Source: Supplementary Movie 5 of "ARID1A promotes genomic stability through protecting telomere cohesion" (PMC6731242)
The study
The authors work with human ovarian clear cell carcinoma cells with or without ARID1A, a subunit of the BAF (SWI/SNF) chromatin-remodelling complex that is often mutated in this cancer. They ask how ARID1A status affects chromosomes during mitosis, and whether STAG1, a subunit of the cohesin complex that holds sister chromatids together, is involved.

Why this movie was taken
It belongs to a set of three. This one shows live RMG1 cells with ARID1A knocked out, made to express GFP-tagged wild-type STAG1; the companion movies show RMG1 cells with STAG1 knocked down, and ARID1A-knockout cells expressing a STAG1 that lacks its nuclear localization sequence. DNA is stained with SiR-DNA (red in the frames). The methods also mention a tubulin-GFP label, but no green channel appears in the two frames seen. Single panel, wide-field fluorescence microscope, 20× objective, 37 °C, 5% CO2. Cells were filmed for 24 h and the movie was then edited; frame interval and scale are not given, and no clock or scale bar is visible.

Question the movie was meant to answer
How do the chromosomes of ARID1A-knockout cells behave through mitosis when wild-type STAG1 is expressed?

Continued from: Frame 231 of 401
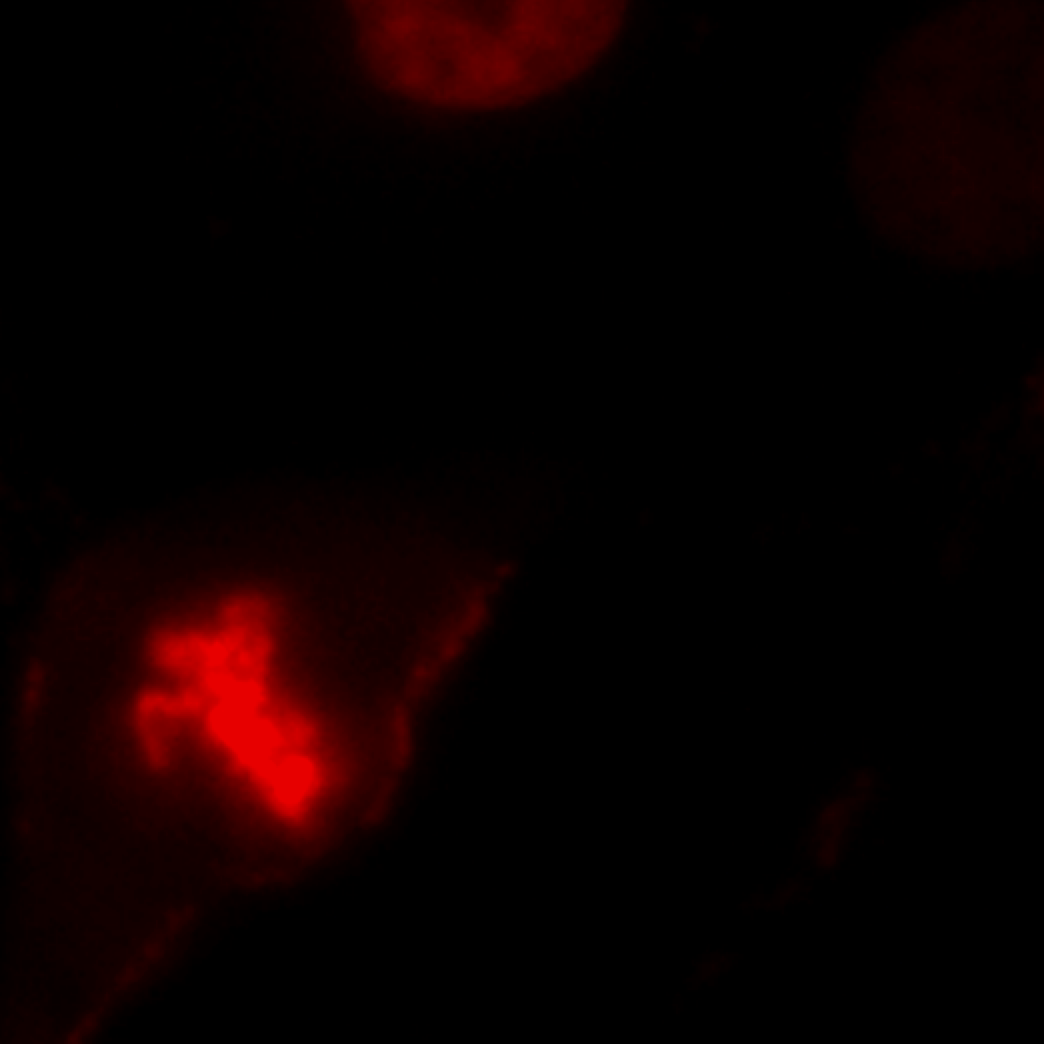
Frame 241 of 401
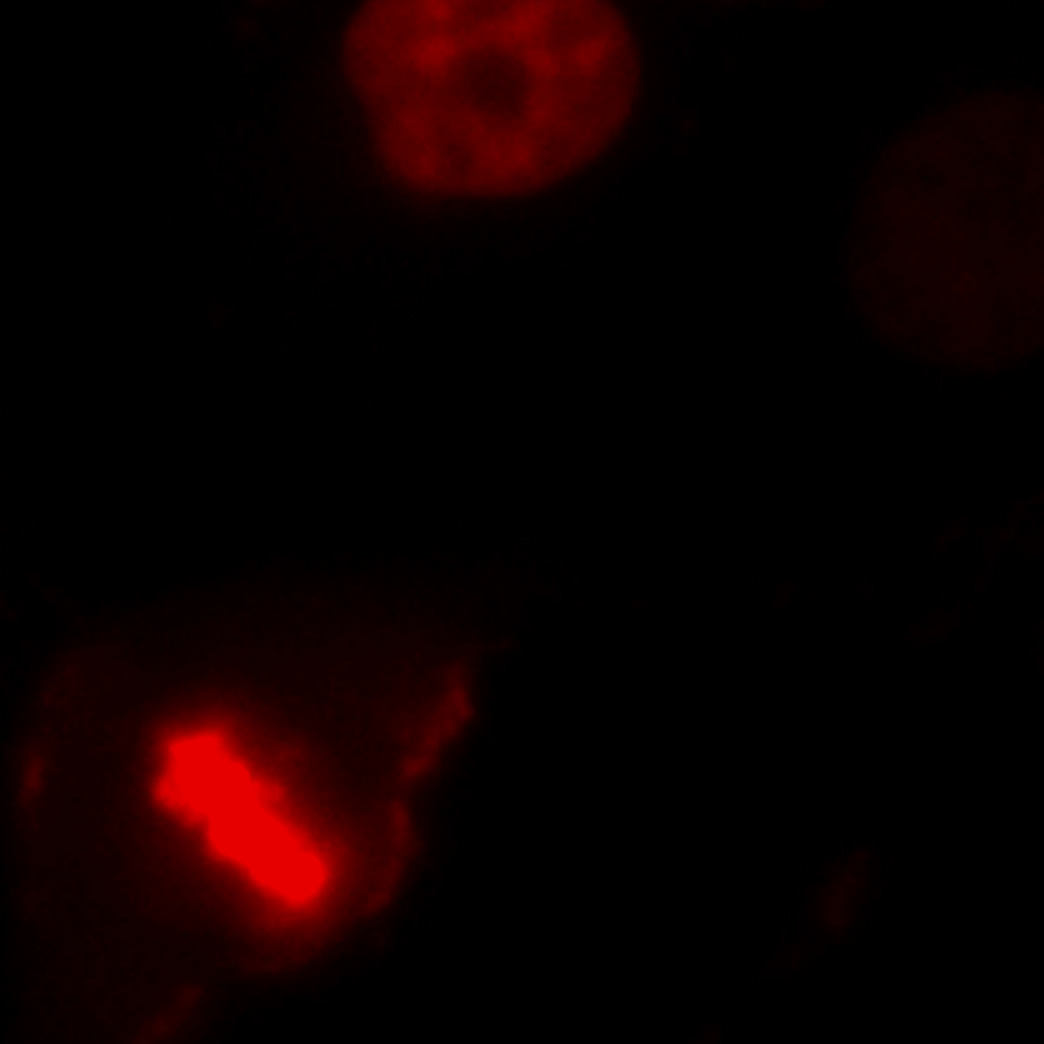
The cell has essentially reached metaphase. The hooked strand and broader lobe that projected toward one pole are gone, and nearly all the SiR-DNA now lies in one compact bar along the same axis as the earlier partial plate. The stragglers were therefore probably brought to the equator by kinetochore motors such as CENP-E and by microtubule attachment, so their lateness was not a lasting alignment failure.

One end of the plate is still broader and ragged, and a faint shoulder projects on its other face. These could be chromosomes still settling or a slight plate tilt; the signal is saturated, so gaps or single chromosomes within the bar would be hidden.

The bar has not split, consistent with cohesin still holding sister centromeres against spindle pull while the checkpoint restrains APC/C and separase. This ARID1A-knockout cell can thus align most of its chromosomes, but one cell without visible GFP-STAG1 cannot show that STAG1 is the reason. Anaphase will be the more informative test.

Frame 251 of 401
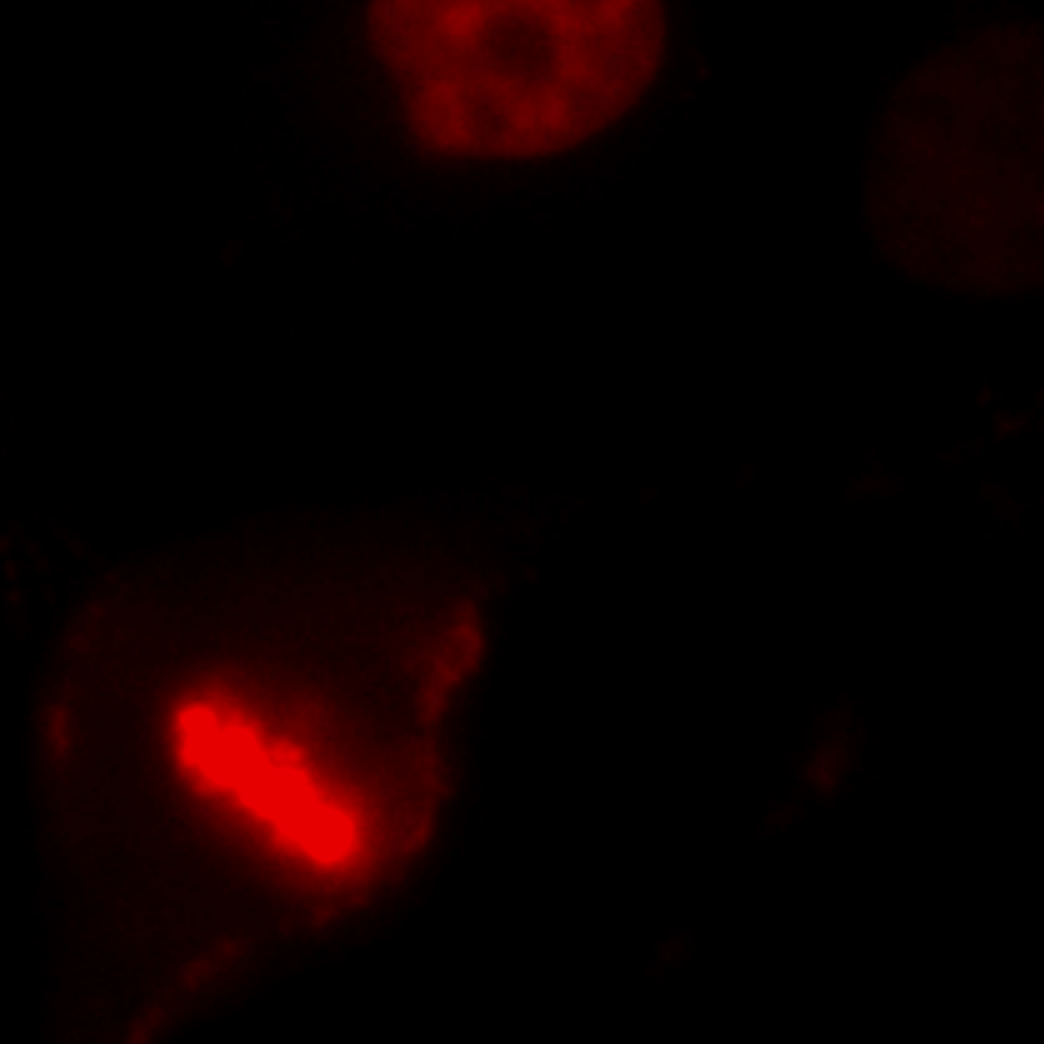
The cell stays in metaphase and tidies its plate. The broader, ragged end narrows, so the SiR-DNA bar becomes more even in width, as expected when the last chromosomes settle into balanced attachments between opposing kinetochore fibres. The faint shoulder on the other face now appears as a small clump beside the middle of the plate. It is therefore more likely a chromosome or a few arms still outside the plate than simple plate tilt, although focus could have sharpened it. A second, fainter spot lies farther out on the same face, about a third of the plate's length away along the spindle axis. It could be an unaligned chromosome nearer the pole, or dye in organelles gathered there; it is too blurred to tell.

The plate also turns by roughly 10° relative to the cell margin. In other human cells, cortical dynein pulling astral microtubules rotates the spindle; that may happen here, although reshaping of the ragged end could account for part of the turn.

The bar has not split, so sister cohesion appears to hold against spindle tension. An unattached or poorly attached chromosome could be keeping the checkpoint active, but the delay is not abnormal on this evidence, and segregation remains untested.

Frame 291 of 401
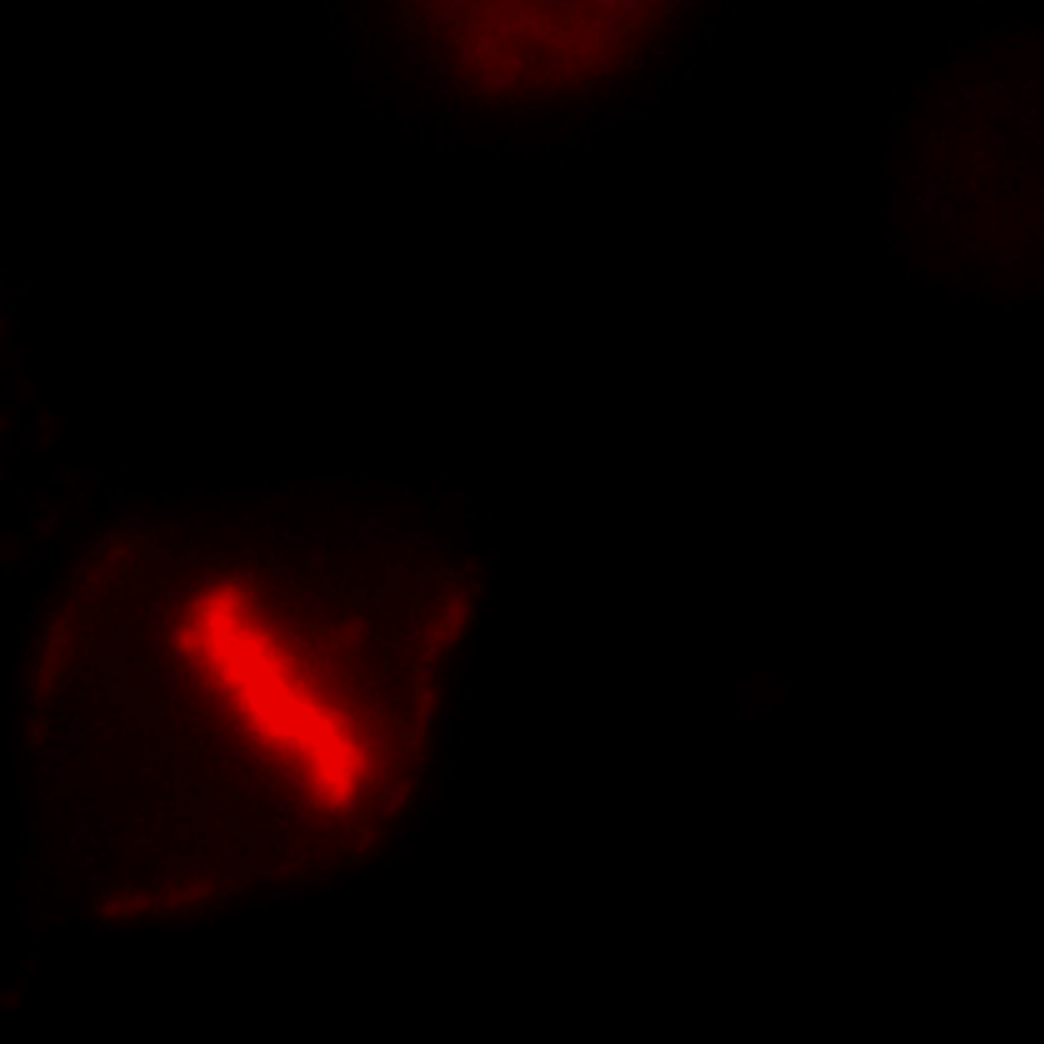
The cell stays in metaphase while its plate keeps remodelling, so the tidiness reported earlier did not last. Chromosomes or arms first flare toward both poles from one end of the plate, then largely regather; later the opposite end forks. This probably reflects shifting kinetochore-microtubule forces and chromosome oscillations, with some contribution from tilt. The bar has not split along its length, so sister cohesion appears largely intact; sustained scattering, as follows long metaphase arrests in other human cells (PMC3149067), would instead raise the possibility of cohesion fatigue.

Late in the interval, a faint strand lies off the plate on the side of the earlier clump, on the spindle axis and about where the fainter spot stood before. It may be a chromosome lying toward the pole, whose kinetochores could be keeping the checkpoint active. It was not continuously visible and the focus changed, so dye in organelles gathered near the pole remains possible.

The plate turns back by about 10°, undoing its earlier turn, so the spindle rocks rather than rotating steadily, perhaps under changing cortical dynein pulls. The cell's extended side draws in, suggesting continued rounding. Anaphase has not begun, so STAG1's effect on segregation remains untested.

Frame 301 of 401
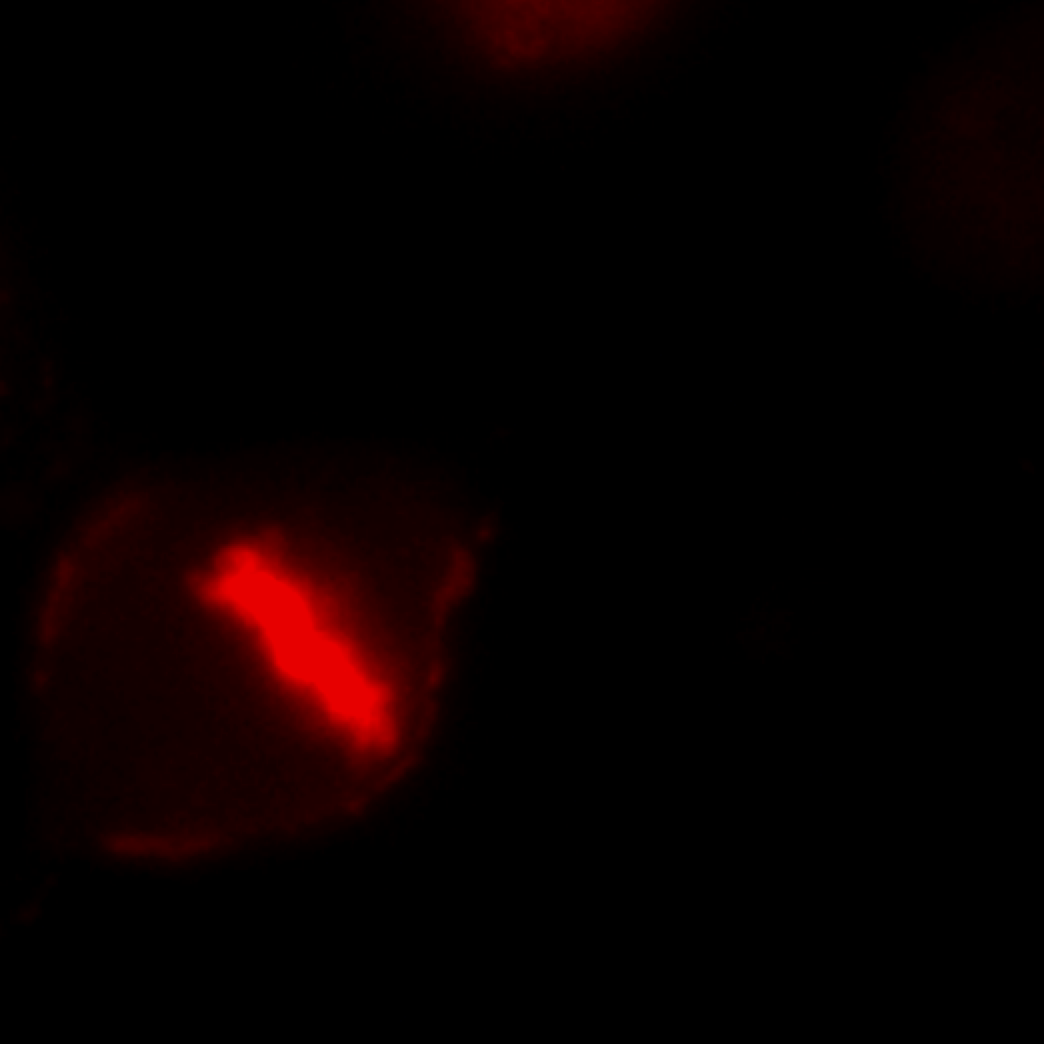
The cell remains in metaphase: its chromosomes still form one unsplit bar, so most sister chromatids are probably still held together by cohesin while separase stays restrained. The plate is slightly thicker and uneven, with short projections toward both poles at its previously forked end. These are probably chromosomes or arms shifting as kinetochore fibres grow and shrink, although tilt or blur could add to the thickening. There is no matched movement of two chromosome sets that would mark anaphase.

The faint strand beside the plate is no longer distinct, and a diffuse SiR-DNA haze lies on that face. A straggler may have rejoined the plate, but it could equally have left focus, so complete alignment is not established.

The plate keeps its angle, so the spindle's turning has paused, but it moves toward the nearer side margin. Because the margin does not follow fully, the spindle is probably shifting inside the cell, perhaps pulled by cortical dynein. STAG1's effect on segregation remains untested.

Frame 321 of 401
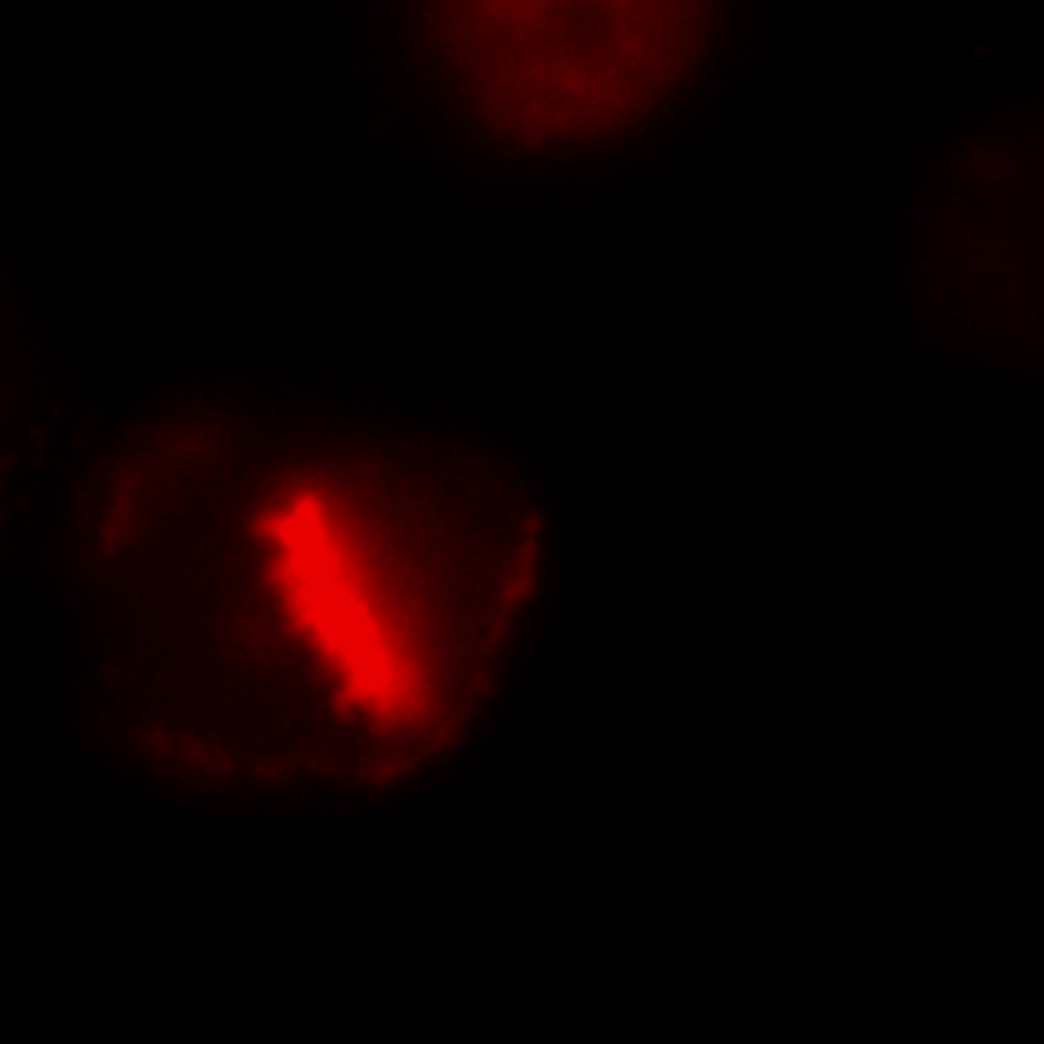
The cell remains in metaphase: its plate still has not split, so cohesin is probably still holding most sister chromatids together while separase is restrained. Partway through, a small SiR-DNA clump stands just off the middle of the plate, on the face opposite the haze noted earlier. By the end the sharp clump is gone and the plate is straighter, but a broad blur occupies nearly the same place. The chromosome or arms may therefore have left focus rather than been drawn back by kinetochore fibres. The short, comb-like projections that remain along that face are probably chromosome arms, and no matching set moves toward the other pole, so this is not anaphase.

The plate turns a little over 10° against the nearer margin, mostly late, and recovers some of its distance from that margin. Its earlier shift was therefore not lasting, consistent with fluctuating cortical pulls on astral microtubules.

The plate and cell margin also move together toward the neighbouring nuclei, suggesting that the whole cell is displaced, perhaps by retraction fibres or cell contacts. STAG1's effect on segregation remains untested.

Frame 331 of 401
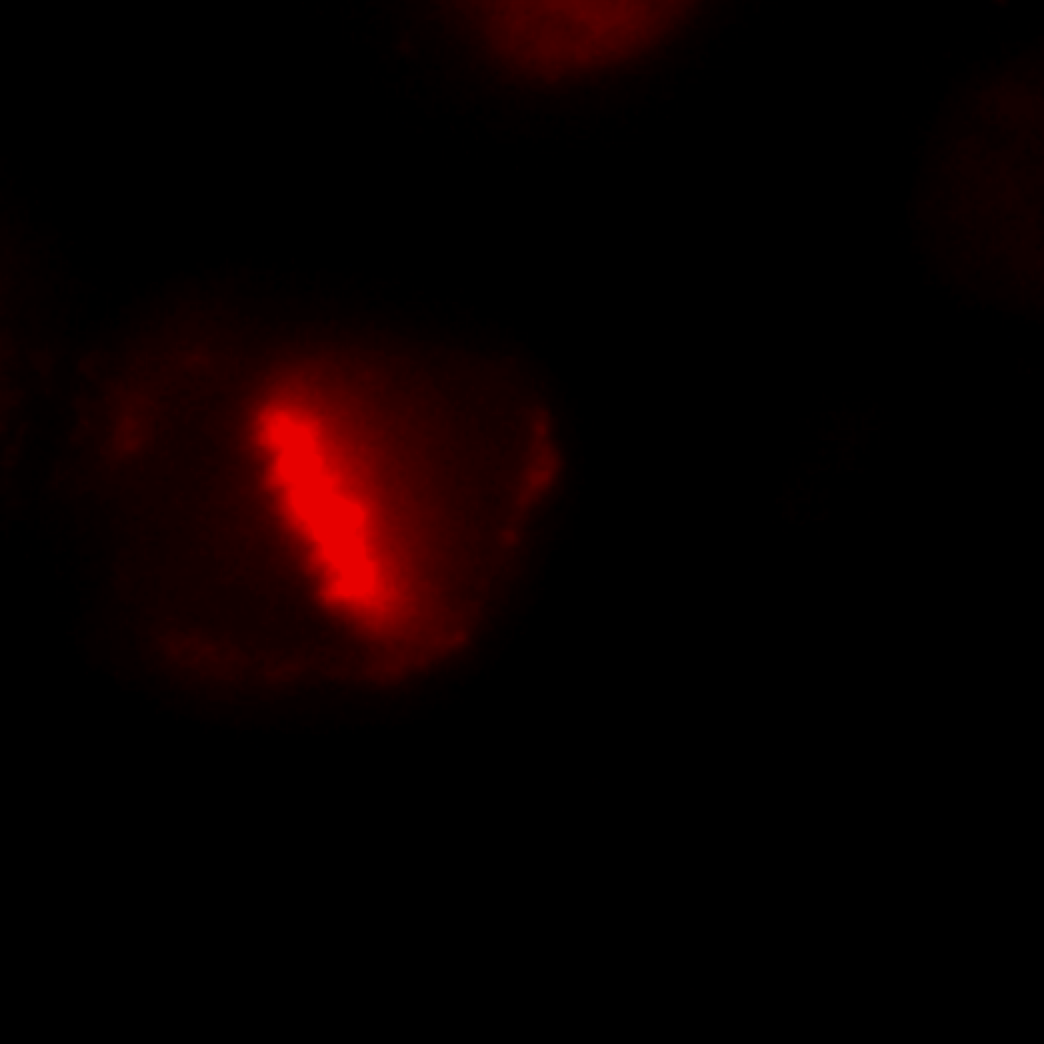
The cell remains in metaphase and its plate becomes more compact, still without splitting. This suggests that cohesin continues to hold most sister chromatids together while separase is restrained. The hooked projection at one end and the spur at the other have drawn in, probably as kinetochore fibres and chromokinesins repositioned chromosome arms. A small shoulder now juts from the middle of the hazy face. It could be an oscillating chromosome, but nothing moves to match it on the other face, so it is not anaphase.

The plate keeps its angle, so the turning seen earlier has paused. It also sits farther from the nearer side margin and closer to the middle of the cell, as if cortical dynein pulls on the two poles are becoming more balanced. Plate and margin together move toward the neighbouring nucleus by more than the shared drift, supporting continued whole-cell displacement.

The persistent haze could hide an unaligned chromosome, and STAG1's effect on segregation remains untested.

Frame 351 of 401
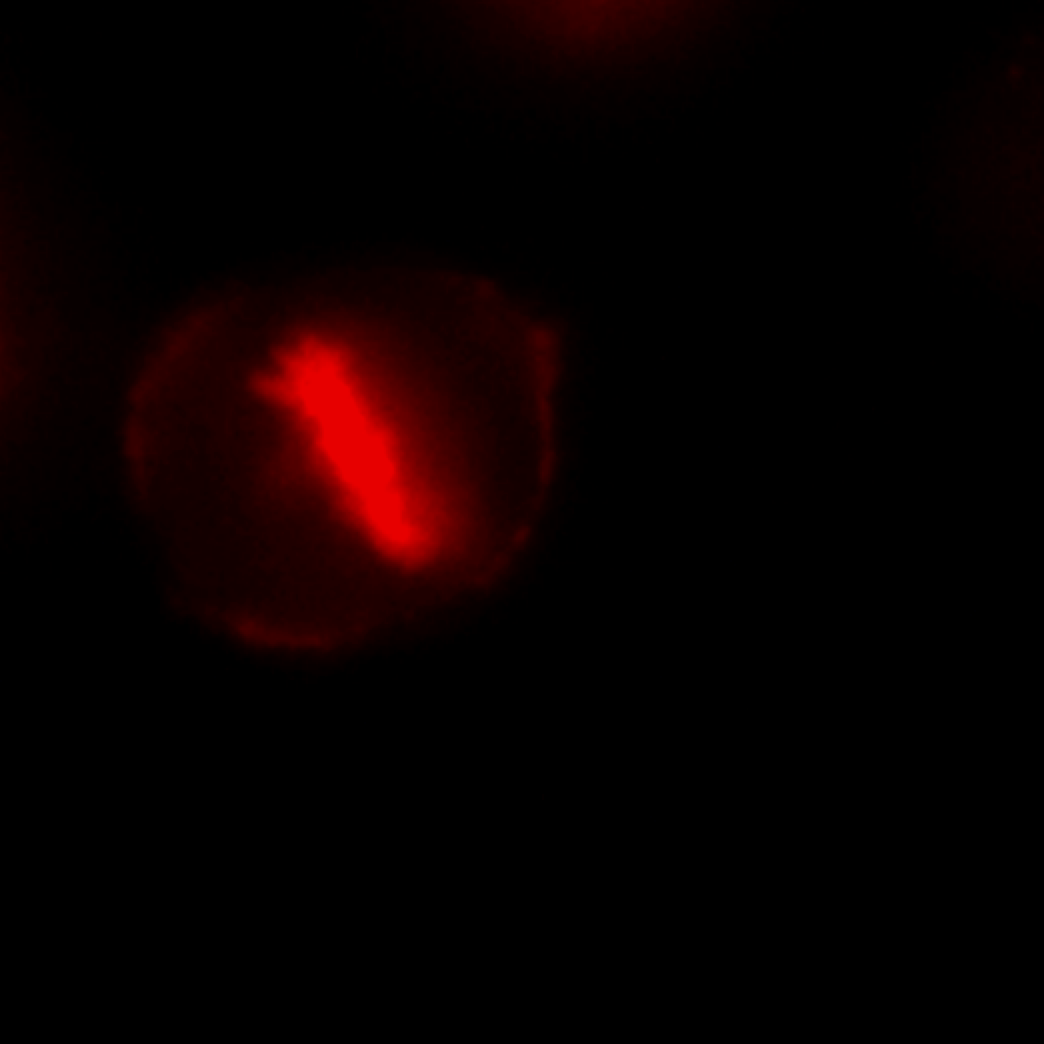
The cell remains in metaphase and its spindle is rocking. The unsplit plate swings about 10° within a fairly stable margin, then turns most of the way back, so the earlier stop was only a pause. Cortical dynein pulling on each pole's astral microtubules could produce such reversals. The plate stays near the cell's centre, supporting more balanced pulls, while the margin becomes clearer and rounder, consistent with actomyosin tension, though focus may contribute.

The shoulder on the hazy face is gone, so it was probably an oscillating chromosome or arm. A blurred SiR-DNA spot is plain again off the middle of the opposite face, where the earlier clump stood; a chromosome may still lie there outside the plate, although dye gathered near the pole is possible. A new spur then projects toward the same pole from one plate end, with no matching movement on the other side, so this is not anaphase.

The near-complete plate has now lasted about three times as many frames as prometaphase. If frames are evenly spaced, the checkpoint may still be restraining APC/C, perhaps because of a poorly attached chromosome. Stress from the dye is a weaker explanation: in four other human cell lines SiR-DNA disturbed anaphase without lengthening mitosis (PMC10509460). Without a control cell in view, neither ARID1A loss nor STAG1 can be blamed.

